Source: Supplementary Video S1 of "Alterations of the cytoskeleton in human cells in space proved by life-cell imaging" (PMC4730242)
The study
The authors built a compact spinning-disc confocal fluorescence microscope (FLUMIAS) and used it to image living human follicular thyroid carcinoma cells (FTC-133) on parabolic aircraft flights and on the TEXUS 52 sounding rocket.

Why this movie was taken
It follows adherent cells during the rocket's free-fall phase (about 6 min, below 10^-4 g), which comes after a launch with hypergravity and vibration. The cells stably express Lifeact-GFP (green), which labels F-actin; only the 488 nm laser was used. A field with three cells was selected before launch. Imaging (40x objective) was done in five rounds of about 25 s, about 125 s in total, as z-stacks of 28 layers 300 nm apart; the video was assembled from corresponding sections. Single panel, no clock or scale bar visible in the frames seen. The first frame is probably the pre-flight 1 g image (unsure), so the interval to the next frame may be much longer and the field may shift. White and purple arrowheads were added by the authors.

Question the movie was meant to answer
What, if anything, happens to the F-actin cytoskeleton and the cells during microgravity, and when?

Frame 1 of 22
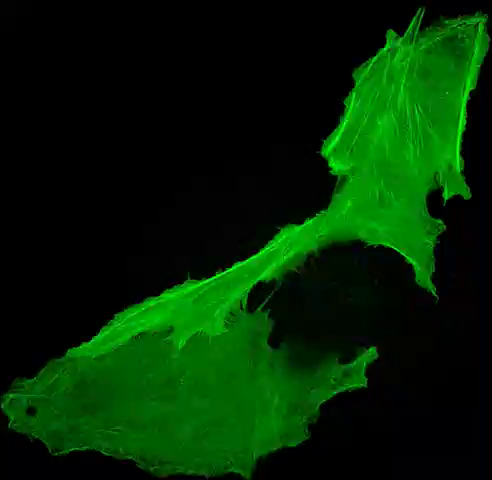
These three thyroid carcinoma cells hold their shape by balancing actomyosin pull against their grip on the substrate. Lifeact-GFP reports F-actin, plus a diffuse haze because the probe also binds monomeric actin. In adherent cells generally, myosin II tensions actin bundles anchored at integrin adhesions, while Arp2/3 and formins build protrusions at the margin, with filaments turning over in seconds to minutes. The flight asks whether this network reorganizes once weight is removed, although launch vibration and hypergravity come first and could leave their own effects.

Here the cells look well spread and under tension, as expected if this is the 1 g reference. The uppermost cell carries long, roughly parallel stress fibres and thick bundles along its sides, ending at pointed corners that are probably adhesion sites. The elongated middle cell stretches as a fibre-rich strap toward its broad neighbour, with concave, actin-lined edges between anchor points and fine spikes, probably filopodia or retraction fibres, where the two meet. The broad cell is dimmer, with a fine meshwork and few thick cables; lower tension or simply lower probe expression could explain this. No margin shows obvious blebbing or collapse, so later changes can be judged against an intact cytoskeleton.

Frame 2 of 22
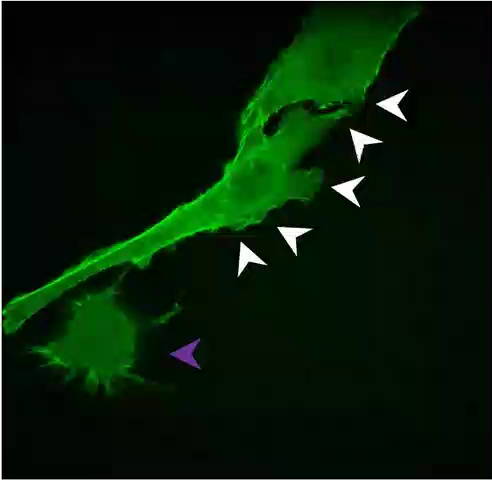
Between these images the cells' balance between adhesion and contraction has shifted. The broad cell, which had covered well over the uppermost cell's area, has pulled in to a compact body ringed by spikes, most simply retraction fibres still stuck where its margin had been; a separate actin-rich strip beside it is probably a remnant of its former side arm. Actomyosin contraction outlasting weakened adhesions would produce this. In HeLa cells, partial loss of adhesion itself triggers actomyosin-driven rounding that leaves retraction fibres (PMC10165398).

The middle cell has lost its long pointed corner, and its taut concave edge has given way to a ragged margin with a blunt, lamellipodium-like lobe. Where only a notch had parted it from the uppermost cell, a long gap now runs between them, suggesting weakened contacts. Few of the uppermost cell's parallel stress fibres remain visible, but this image is much smoother than the first, so smearing or a different optical section could hide them.

The field has shifted, but displacement alone cannot explain the shape changes. If the first image is preflight, launch vibration and hypergravity fall within this interval, so weightlessness cannot be singled out as the cause.

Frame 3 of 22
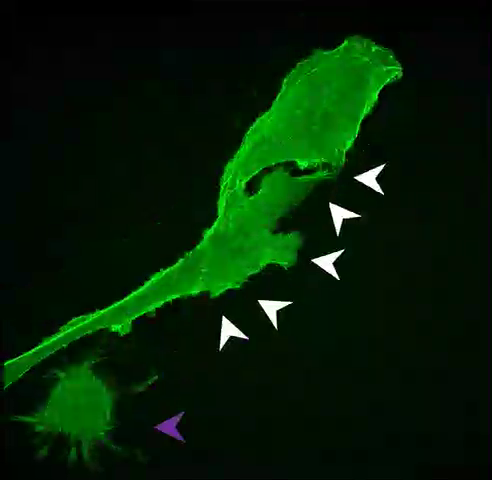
The cells mostly hold the altered state they had already reached, so the large rearrangement came before this interval and is not continuing at that pace. The whole field has moved together, which is stage or field drift rather than migration. The gap between the middle and uppermost cells keeps almost the same outline, and a sharper actin bundle along its lower lip suggests the middle cell's margin is still under tension there.

The middle cell's blunt lobe looks slightly fuller, filling in toward the spike below it. This could be slow Arp2/3-driven protrusion or just a different section. The broad cell keeps its compact body, its persistent spikes and its side strip, without clear further shrinkage.

The uppermost cell still shows few parallel stress fibres, but the image remains too smooth inside the cells to tell whether bundles are gone or merely unresolved. Its far end, now in view, carries an actin-rich rim, so cortical actin persists.

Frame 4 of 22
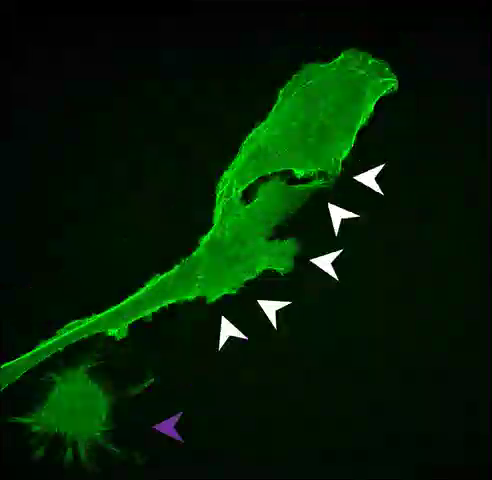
The cells' actin architecture is essentially holding over this step. The uppermost cell looks slightly shorter, but the displacement fades steadily through the middle cell to almost none at the broad cell, so a small compression of the whole image explains this better than coordinated contraction.

The gap between the upper two cells stays open with its outline intact. The actin bundle along its lower lip and the dense F-actin spot on its upper lip both persist. The two images match so closely once that distortion is allowed for that they probably come from one acquisition round, so this stability says little about how fast filaments turn over. The middle cell's lobe and notch neither advance nor retract clearly, which weakens my earlier suggestion of slow protrusion. The broad cell keeps its spikes and side strip.

The uppermost cell retains cortical actin and short fibres near its far end, without visibly rebuilding the long parallel bundles.

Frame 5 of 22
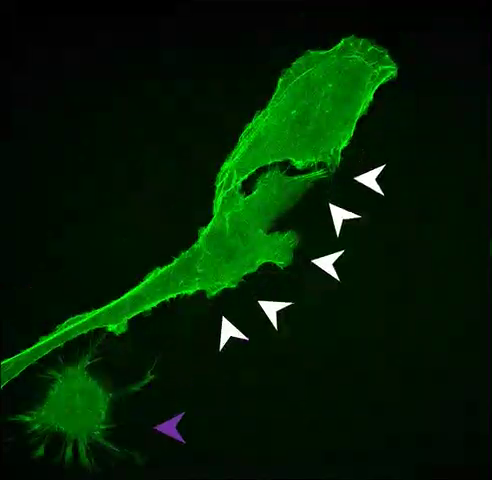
The cells keep their shape and contacts, and what this frame mainly adds is evidence that more bundled actin survived than the smoother images suggested. The uppermost cell now shows several parallel fibres along the side running down to its junction with the middle cell, plus a long arc beneath its far margin. These sharpen together with fine detail in all three cells, so clearer rendering of the image, or a slightly different section, explains them better than sudden assembly. Some of the apparent stress-fibre loss after the first image was therefore probably unresolved fibres, although the cell's centre still shows no long cables.

The bundle on the gap's lower lip resolves into a few parallel strands, consistent with a tensed, anchored margin, and the gap neither heals nor widens. The middle cell's lobe shows short ribs at its tip, probably microspikes, without clear advance. The broad cell stays compact, its spikes and thin side strip still apparently attached. The uppermost cell's regained length supports distortion, not contraction, in the previous step.

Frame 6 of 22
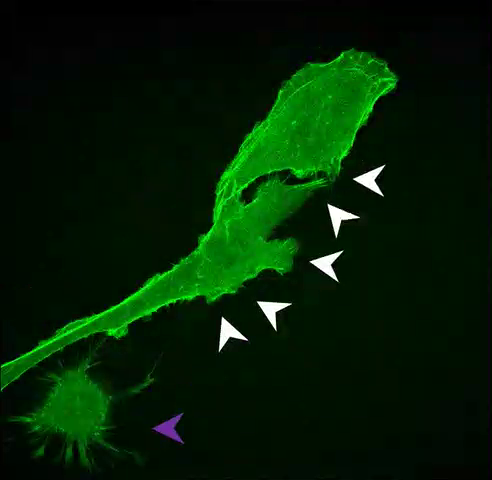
The cells' actin network is holding, with no clear remodelling over this step. The two upper cells look a few percent shorter, which could suggest contraction. However, their features slide in a single direction oblique to the cells' long axis, and their widths stay the same. Cells contracting from anchored ends should shorten along their own fibres, so distortion of the image is more likely. The displacement falls off evenly from the uppermost cell's far end to almost nothing at the broad cell, as a compression of the whole image would produce.

Within the uppermost cell, the side fibres, the far-margin arc and even scattered F-actin puncta keep their relative positions. The gap, its fine bridging filaments and the parallel strands on its lower lip also persist, so contacts there are neither healing nor tearing. The middle cell's lobe keeps its ribs without advancing, and the broad cell's spikes remain, probably still anchored. Turnover within these structures could continue unseen.

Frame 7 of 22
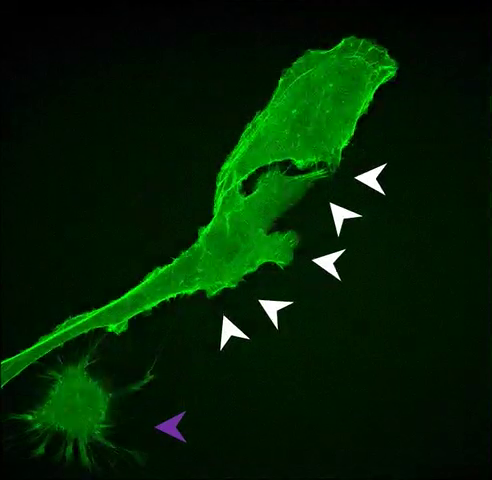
The cells keep their actin architecture unchanged over this step, and the uppermost cell's recovery of length undoes its apparent shortening one step earlier. Relengthening by protrusion would need new actin and fresh adhesion at the far margin. Instead, the rim, the arc beneath it and the interior F-actin puncta all shift together, and displacement again fades progressively through the middle cell to little at the broad cell. That gradient fits image distortion better than cell-driven stretching.

The gap between the upper two cells keeps its outline, its fine bridging filaments and the parallel strands on its lower lip, so this contact is neither repaired nor visibly torn further. The middle cell's flap below has a diffuse free edge beside those sharp strands; it may be thin or partly lifted from the substrate, but it was already so. The lobe's ribs and the broad cell's spikes persist, suggesting attachments hold. Even single puncta are unchanged, so the images are probably from the same acquisition round and cannot show whether filaments are turning over.

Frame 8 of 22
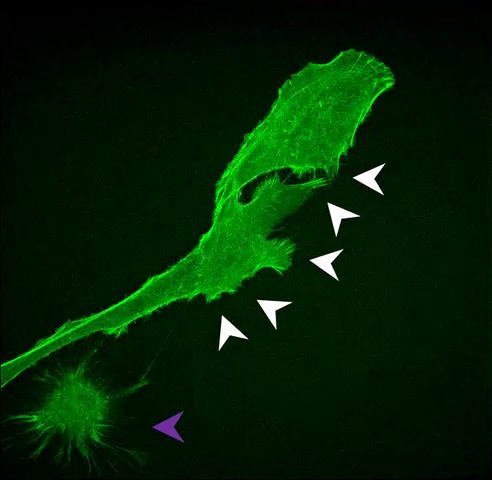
The cells' margins have moved between these images, alongside a general sharpening that reveals how they grip. The middle cell's lobe loses its smooth rounded front and roughly a tenth of its area, leaving clearer ribs along a more ragged edge. The tip of the broad cell's side strip moves toward its body, and the body itself looks more compact. Slow retraction past points that remain attached fits all three, although a different section may contribute to the lobe and body.

At the uppermost cell's far end, short radial fibres run to the rim and cross the curved arc behind it, an arrangement that in other spread cells links adhesions to contractile arcs. Its interior now shows a mesh of short filaments and puncta but no long parallel cables. Fine actin spines fringe both lips of the gap, probably microspikes or retraction fibres, and its main outline is kept. The flap stays diffuse even here, consistent with weak attachment. The broad cell's spikes continue as fibres into its body, so they are probably anchored to internal actin. Simultaneous sharpening everywhere argues against new assembly, and the uppermost cell's renewed shortening repeats the earlier distortion.

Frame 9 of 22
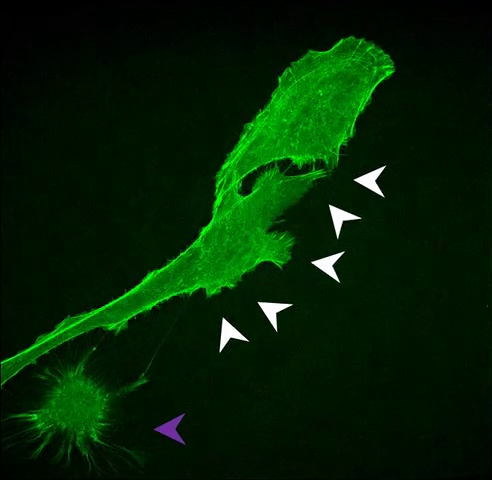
The cells again hold their actin architecture. The uppermost cell's renewed lengthening reverses the last step's shortening, and its rim, arc and interior puncta are carried along together, so this is the same uneven image distortion rather than protrusion. The gap keeps its outline, marginal spines, bridging filaments and lower-lip strands, which argues against either healing or tearing. The middle cell's lobe keeps its ribs without advancing.

The more informative structure is a very fine actin-positive thread, faint before and clearer now, running from the tip of the broad cell's side strip toward the middle cell's underside. It is probably a retraction fibre or membrane tether left when the cells pulled apart, so the strip I called separate may still be linked to its neighbour. Its nearly straight course suggests slight tension, but its clearer appearance probably reflects the section rather than growth. The broad cell's spikes persist, so its residual attachments still seem to hold.

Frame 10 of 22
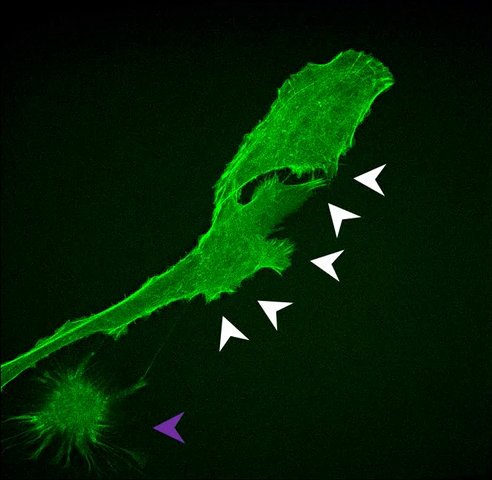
The cells keep their actin architecture over this step. The uppermost cell's shortening is the recurring distortion again, since its rim, arc and interior puncta slide together while the broad cell barely moves.

What holds this contact together is easier to see now. The actin cable edging the gap's upper lip does not end at the gap's closed corner. It runs on across the junction toward the uppermost cell's side bundles, as it already did in the previous frame. This probably marks that cell's own border, lying over or against the middle cell, with its smooth concave arc held taut between the two ends of the gap. A continuous cable like this could spread actomyosin tension around the opening, which may help explain why the contact has not torn apart.

The bridging filaments, the lobe's ribs, the broad cell's spikes and the thin thread from its side strip all persist. They match almost exactly, as expected if both images belong to one acquisition round, so filament turnover cannot be judged from them.

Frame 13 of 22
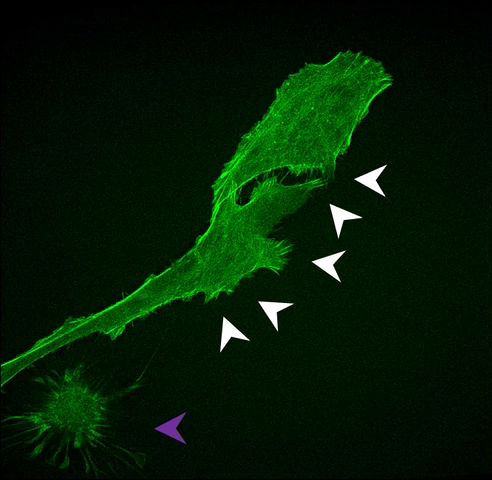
The cells keep their main fibres and contacts, but their edges shift at the end of this interval, probably as a new acquisition round begins. The middle cell's lobe loses a further few percent of its area, mostly as the web between its ribs draws back, so the ribs stand out more as spikes. The tip of the broad cell's side strip also moves closer to its body. Both fit slow retraction between points that still hold. On the middle cell's outer side, below its junction with the uppermost cell, a low swelling rounds into a small actin-lined bump, perhaps a bleb or ruffle.

Thin, roughly parallel fibres now run lengthwise through the uppermost cell's interior toward its radial rim fibres. Some long bundles are therefore present basally, though they look finer than in the first image. They become visible as overall signal drops, background included, so image brightness or section is a likelier reason than coordinated assembly.

The broad cell's body dims with the rest, but its spikes remain, several ending in widened, actin-positive tips. These are probably small adhesive feet, which would fit a compact body still tethered to its former footprint. More filaments are visible across the gap, whose outline is nearly unchanged, so this does not show repair.

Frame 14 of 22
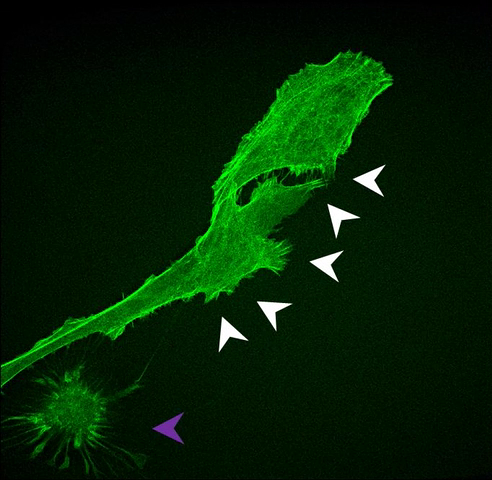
The cells show no clear actin remodelling over this step, and because this time they barely shift or change length, the comparison is cleaner than most. The middle cell's lobe keeps the same ribs at the same reach, and the gap keeps its outline and bridging filaments. The margins are therefore neither advancing nor retracting measurably here. The images probably belong to one acquisition round, so little time may separate them and filament turnover cannot be judged.

Lifeact-GFP signal rises in all three cells together, in bundles and diffuse haze alike, and the empty background rises with it, so a change in image brightness is likelier than a burst of polymerization. The stronger signal brings out a long, slightly curved fibre running lengthwise inside the uppermost cell, supporting the view that some long bundles survived there. The middle cell's flap also brightens yet stays fibre-poor at its soft free edge, still consistent with weak attachment. The broad cell remains tethered by its wide-tipped spikes, and the thread from its side strip persists.

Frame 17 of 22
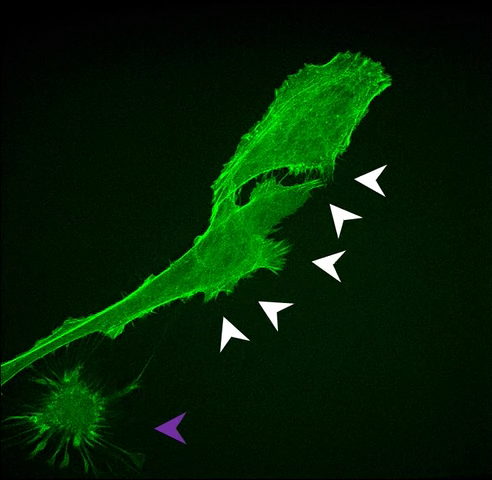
The cells keep their grip and outlines through this interval. In the middle cell, the mottled F-actin mesh looks smoother around a faint, dimmer oval, probably where the nucleus displaces cytoplasm and cortical actin arches over it. The uppermost cell's central mesh softens similarly, while its long curved fibre and side bundles remain. Much of the same mesh pattern is still recognisable and the empty background becomes smoother too, so smoother rendering of the image explains this better than mesh disassembly; a small change of section may add to it.

The middle cell's flap shows its edge more clearly, as short, actin-rich teeth, so its fibre-poor look partly reflected faint signal. New microspikes cannot be excluded, but nothing else at the margins moves. The rounded bump on the cell's outer side, the gap with its bridging filaments, the lobe's ribs and the broad cell's tethers all hold, and the side strip stops neither nearer to nor farther from the body. These images probably share one acquisition round, so the stillness may reflect how little time separates them.

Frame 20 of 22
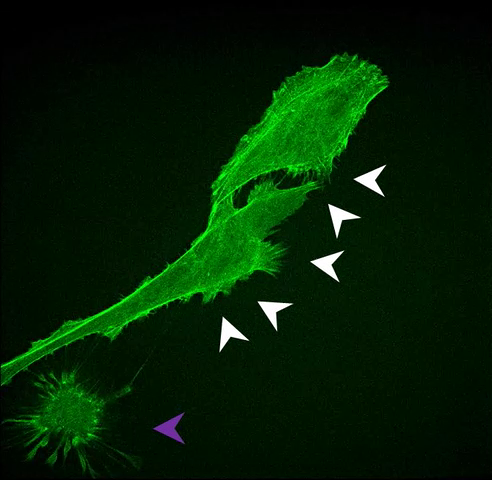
The cells are pulling in their free margins again, and the change comes early in this interval, probably with a new acquisition round. The broad cell's side strip shortens by about a quarter toward the body and ends in a blunter, brighter tip, while the thread beyond it persists. The opposite spikes and their widened feet stay almost in place. One attachment therefore seems to yield while others hold. The middle cell's lobe loses about a tenth of its area as the web between its ribs recedes, leaving the ribs projecting as spikes; these are more likely fibres exposed by retraction than new protrusions. The gap looks slightly larger, with its bridging filaments still present.

The small, rounded, actin-lined bump on the middle cell's outer side, below its junction with the uppermost cell, flattens at the same step and does not round up again. It could be a bleb or ruffle being resorbed, although a different section could also hide it.

The uppermost cell's dim oval near its far end is clearer, probably the nucleus or another F-actin-poor region, while the long curved fibre and side bundles beside it remain. Nothing indicates respreading.

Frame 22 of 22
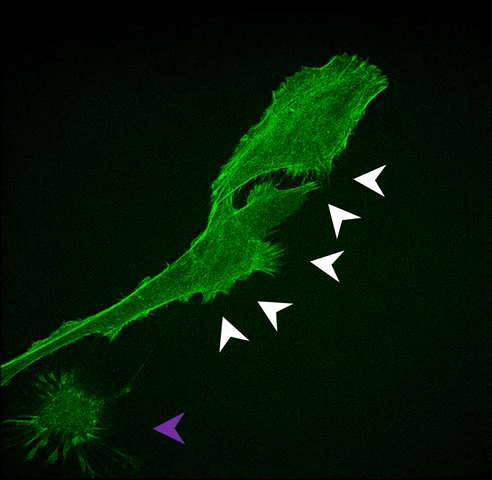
The cells end the sequence with their main fibres and remaining tethers intact, and this last interval adds no clear movement. The final abrupt change is a fall in Lifeact-GFP signal in all three cells, and the empty background falls in about the same proportion, so image brightness explains it better than depolymerization. The mottled F-actin mesh looks crisper again as background grain also increases, while the uppermost cell's dim oval becomes less distinct. The middle cell's flap dims somewhat more than the cell bodies, so a small change of section may also be involved.

The gap, its bridging filaments, the lobe's projecting ribs and the broad cell's spikes, feet and fine thread persist. The clearest reorganization lies between the first two images. Since then the lobe's web and the broad cell's side strip have continued to draw in by small steps, with no respreading. If the first image is preflight, launch stress and early weightlessness cannot be separated as causes, and neither the slow retraction nor filament turnover can be tied to gravity from these images alone.

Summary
These thyroid carcinoma cells balance actomyosin contraction against grip on the substrate, and Lifeact-GFP reports their F-actin. Frame 1 shows spread cells with taut edges and stress fibres. By frame 2, after an unknown and possibly long interval, the broad cell has shrunk into a compact body tethered by spikes, falling from about 1.7 times the uppermost cell's area to well under half of it. The middle cell has lost its pointed corner, and a notch between it and the uppermost cell has become a long gap.

Frames 3–22 fall into four sets of five near-identical images (3–7, 8–12, 13–17, 18–22). These are probably successive rounds of about 25 s, with frame 2 from the first. The cells hardly change within a set but move in small steps between sets (7–8, 12–13, 17–18). The lobe loses about a quarter of its area, mainly as the web between its ribs draws back. The broad cell's side strip shortens by about a third, while the opposite spike tips stay nearly in place, and the gap opens slightly. Main fibres and tethers persist. The repeated apparent shortening and lengthening of the uppermost cell up to frame 10 is image distortion, and changes in fibre sharpness mostly reflect image quality, brightness or section.

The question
The movie answers partly. Frames 1 and 2 show clear retraction, gap opening and a rearranged F-actin network, and slower stepwise retraction continues during the imaged free-fall period without visible recovery. The authors read the broad cell as detaching and their white arrowheads as appearing stress fibres. Here that cell is only partly detached, still held by tethers. The ribs at the lobe do become more distinct, but largely because the web between them withdraws, so new assembly is not shown. Loss of older stress fibres is also uncertain, because frames 13 and 14 reveal thin long fibres missed earlier.

The cause is not established. If frame 1 is preflight, the large change could come from launch vibration, hypergravity, early weightlessness or delayed responses to any of these. On a later flight of this microscope, launch shifted the focus (PMC6567851), and Lifeact itself can alter stress fibres and cell shape in a dose-dependent way (PMC6397297). Three cells, no ground control and no images within that first interval prevent a firm attribution.

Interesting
1. The broad cell collapsed while the strap-like middle cell kept its main axis. Its sparse thick cables in frame 1 might mean weaker anchorage. The difference is clear, the reason a guess. In HeLa cells, partial loss of adhesion triggers actomyosin-driven rounding (PMC10165398), so a small loss of grip could be amplified. Imaging paxillin with Lifeact during vibration and hypergravity runs, and measuring traction beforehand, would test whether adhesion predicts collapse.

2. The broad cell's strip shortens between rounds while a thin actin-positive thread still extends toward the middle cell (frames 8, 14, 22). This suggests retraction leaving a tether. I am fairly confident of the shortening, but not of a continuous connection. A membrane marker, full z-stacks and laser cutting would show whether the thread is joined and tense; myosin inhibition would test what pulls the strip.

3. An actin cable follows the uppermost cell's edge of the gap and continues toward its side bundles, while fine filaments bridge the opening. The cable probably bears tension, and the filaments may be remnants of contact. The structures are clear, their functions uncertain. Myosin and cadherin labels, with laser cutting of the cable, would test both ideas.

